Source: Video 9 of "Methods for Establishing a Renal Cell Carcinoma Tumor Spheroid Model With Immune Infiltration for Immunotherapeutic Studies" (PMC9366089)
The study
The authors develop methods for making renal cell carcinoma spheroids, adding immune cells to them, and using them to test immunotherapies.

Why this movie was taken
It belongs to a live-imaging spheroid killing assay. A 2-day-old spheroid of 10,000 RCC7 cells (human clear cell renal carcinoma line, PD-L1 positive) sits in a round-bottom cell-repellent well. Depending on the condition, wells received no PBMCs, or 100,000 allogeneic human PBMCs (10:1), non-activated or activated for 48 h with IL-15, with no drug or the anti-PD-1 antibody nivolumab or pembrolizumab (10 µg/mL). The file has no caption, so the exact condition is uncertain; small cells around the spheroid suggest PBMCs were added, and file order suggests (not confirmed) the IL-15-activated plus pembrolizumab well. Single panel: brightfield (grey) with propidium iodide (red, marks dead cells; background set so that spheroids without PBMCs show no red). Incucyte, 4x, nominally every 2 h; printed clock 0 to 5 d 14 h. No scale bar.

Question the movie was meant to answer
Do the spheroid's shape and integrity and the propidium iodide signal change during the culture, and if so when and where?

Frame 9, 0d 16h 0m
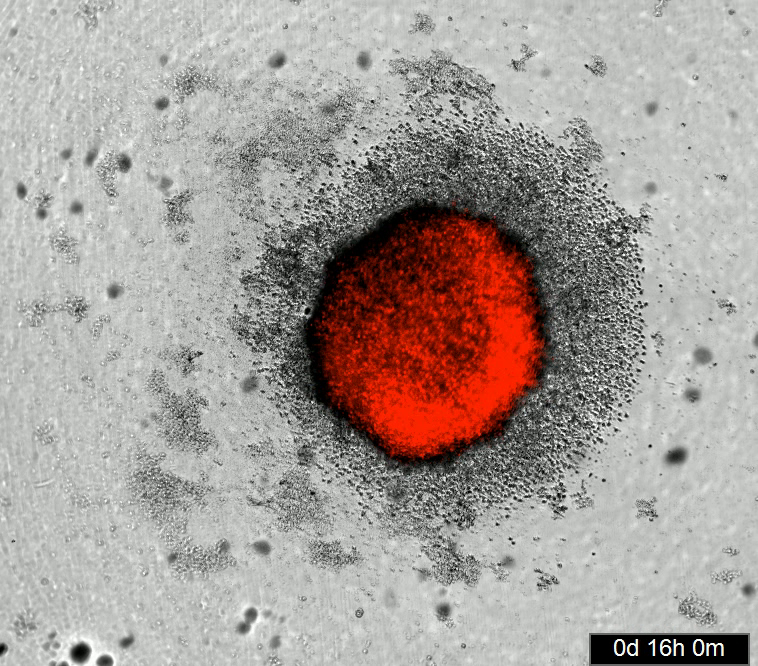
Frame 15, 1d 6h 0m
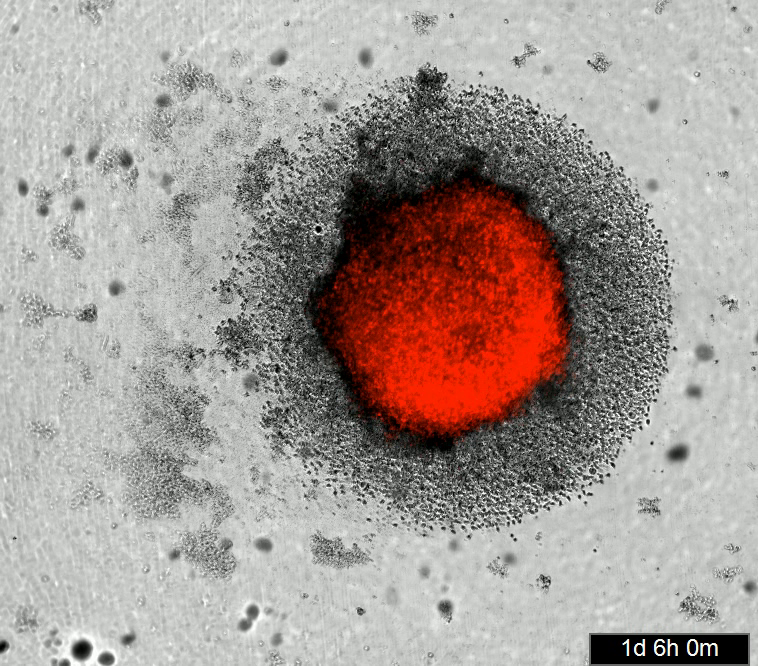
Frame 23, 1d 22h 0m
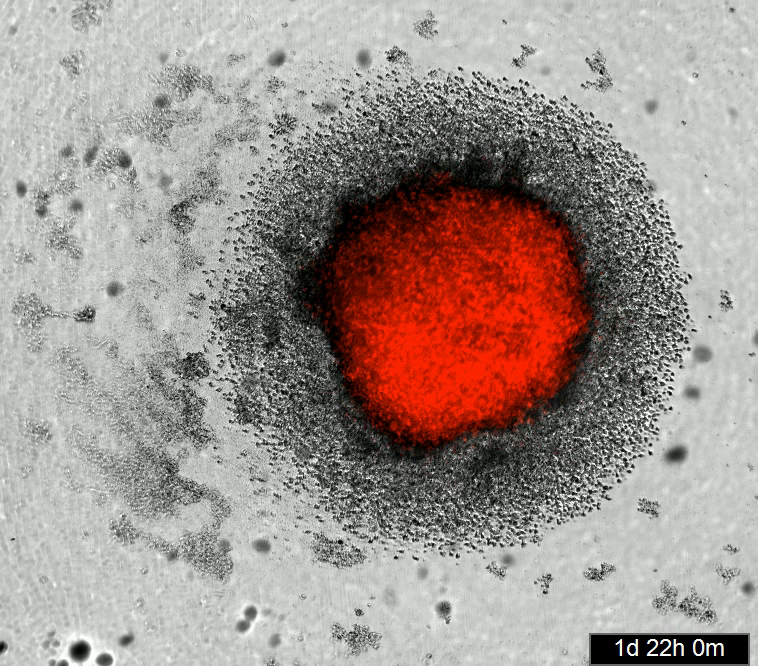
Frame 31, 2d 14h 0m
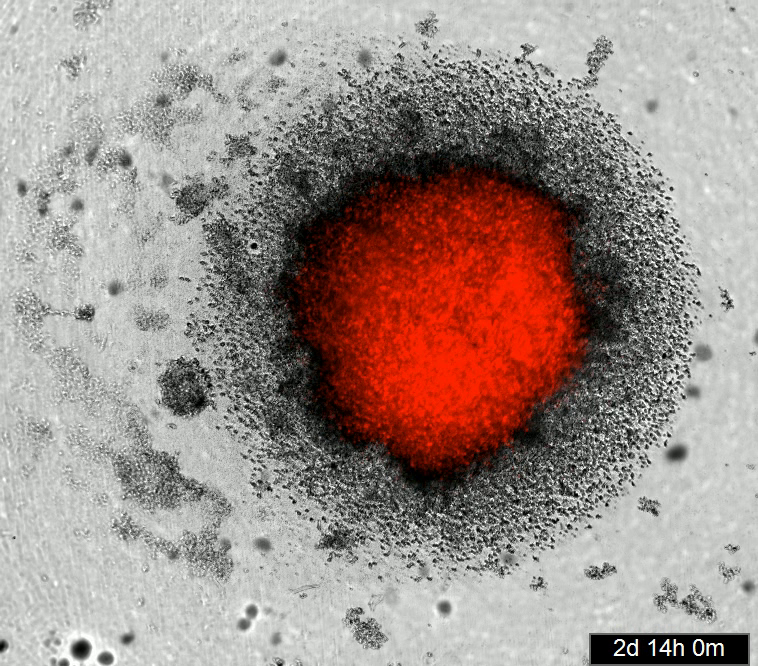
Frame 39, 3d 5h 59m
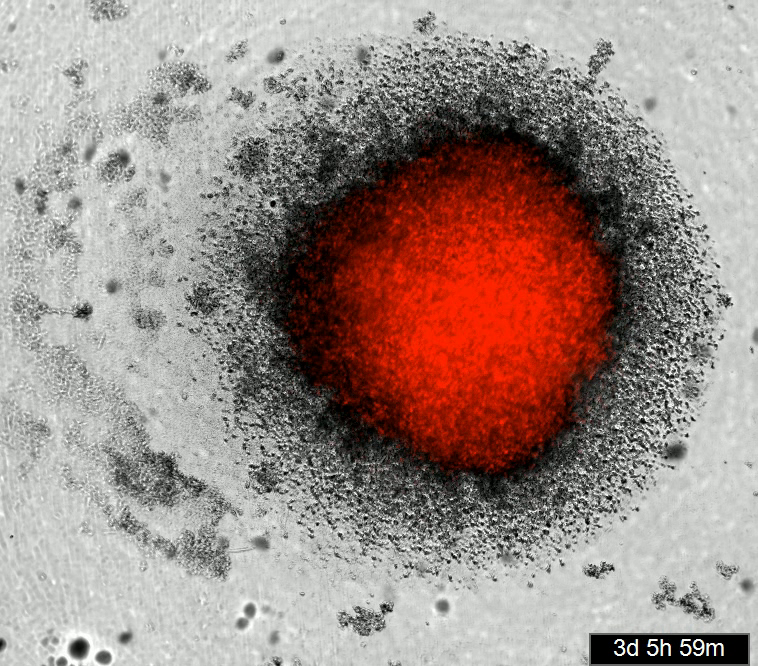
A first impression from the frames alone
A largely dead tumour keeps widening for five days without fragmenting. Seen: after most of the visible tumour is marked, the stained area broadens steadily to the end, and the margin becomes ragged but no large piece detaches. From the notes: spheroids without visible PBMCs do not widen. Established knowledge: dead tissue usually shrinks or crumbles. Inference: slumping of a corpse mound held by residual matrix or released DNA, incorporation of PBMCs, or hidden regrowth could each widen it. The steady rate, beginning around when the death front finishes, suggests slow mechanical relaxation.

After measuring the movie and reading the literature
Killed tumour ball widens, at first from its rim
After immune cells kill a kidney-tumour ball its outline roughly triples in area over five days, and for part of day two the edge moves outward while the visible dead interior does not expand, so the early widening is not a simple outward slump.

The cause of the widening cannot be settled from these files: nothing labels immune cells, height is not imaged and proliferation is not measured. What can be settled is whether the mass widens and how its visible interior moves.

It widens. The propidium-iodide area grows 2.9-fold from 16 h to the end and the dark outline 3.3-fold from its 8 h minimum, with a ragged but unbroken edge. Two of five other movies opened, those with early massive death, repeat it, though their dark outlines level off late. A PBMC well with late death widens weakly, and neither well without PBMCs widens. The rate is not steady: it increases after about two days.

The first reader preferred slow mechanical relaxation of a corpse mound, which should carry the interior outward. I tracked the red texture between successive frames. In frames 16-24, about 32-50 h, the interior moved outward less than the edge in 25 of 27 frame pairs over three of three fast-killing wells, and was static or contracting in 22 of 27. A known expansion added to the same pairs was recovered at 1.7-1.8 of 2 px, and changes of window and threshold mostly kept the result, least well in the main movie. Real contraction is secure only in Video 6. During this window the edge is therefore not simply an interior being pushed out, at least in the layer facing the camera.

Later evidence points the other way. In the main movie the interior expands as fast as the edge in frames 34-44 (below it in only 5 of 11 pairs) and about half as fast afterwards. Spreading, swelling or insertion of cells must contribute then. Frames 9-15 could not be measured reliably.

A dark clumped collar lies ahead of the red edge, and red later occupies its place. Adhering, infiltrating and dying PBMCs are the likeliest material; the paper's flow cytometry finds about 26% CD45+ cells at 24 h with IL-15 PBMCs. But the surrounding ring is not depleted, so resupply has to be assumed.

The paper describes disaggregation after 24 h and shows an enlarged red mass in Fig. 6A, but plots mean red only. In this movie displayed mean red is flat while displayed total rises 2.8-fold. The display is uncalibrated, so this is a caution about the readout.

Enlargement of effector-treated spheroids by swelling and bound cells is published for CAR T cells (PMC8744335). The five-day course and the motion test are the only additions: a new case of a known kind.

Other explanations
1) Slumping or spreading of a dead mound (first reader's choice): about 22% as main cause over the whole movie. For: widening begins as death completes; interior expands late (frames 34-44 main, as fast as the edge); Video 8 widens after its first PI. Against: interior not expanding in frames 16-24 in 3 of 3 wells; edge speeds up where passive relaxation should slow; total red rises. The last is weak, since an opaque mound imaged from below could keep its surface brightness while flattening. Caveat: only the layer near the camera is tracked; an overlying layer could slump over it. 2) Loosening or swelling by infiltrating lymphocytes: about 18% as main cause, likely a late contributor. 3) Hidden tumour regrowth: about 3%; visible face PI-positive and no-PBMC spheroids do not widen, but no tumour label. 4) Threshold/display artefact: about 2%; red and dark outlines widen independently in 3 of 3 fast-killing wells.

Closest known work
Nearest: PMC8744335 (opened, passages). HER2-CAR T-treated BT474 spheroids became significantly LARGER than controls within 24 h despite killing; authors invoke swelling and bound CAR T/dead cells and warn that size misleads. Same: effector-treated spheroid enlarges and confounds size readout. Differs: CAR T, one endpoint, live core. What is left as new: a five-day course around a PI-positive mass and the interior-versus-edge motion test. PMC8197009 (opened, passages): RCC spheroid size and shape vary with native T cells; no such time course. PMC12520373 (opened, passages) and PMC5951939 (opened, passages): spheroid killing with PI or size measures; no matching enlargement in the passages read.

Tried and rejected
Single-pair strain fits and radius-binned velocities (crashed or stopped before Video 3; main and Video 6 showed interior motion at or below zero in frames 16-24) were noisy; pooled fits with injected expansion replaced them. Frames 9-16 unusable: injected +2 recovered as only about +1 in main, and Video 3's interior came out positive (+1.09±0.48), against my reading. Frames 34-45 in Video 3 also failed the control (+0.6 of 2), so no late claim rests on it. Two-frame lag recovered 1.2-1.7 of 2 and kept the sign in all wells, with wide errors in main. Halo area mixed in debris and was dropped. Ring depletion as proof of PBMC transfer failed. Video 1's dark threshold under-segments a pale spheroid; judged by eye.

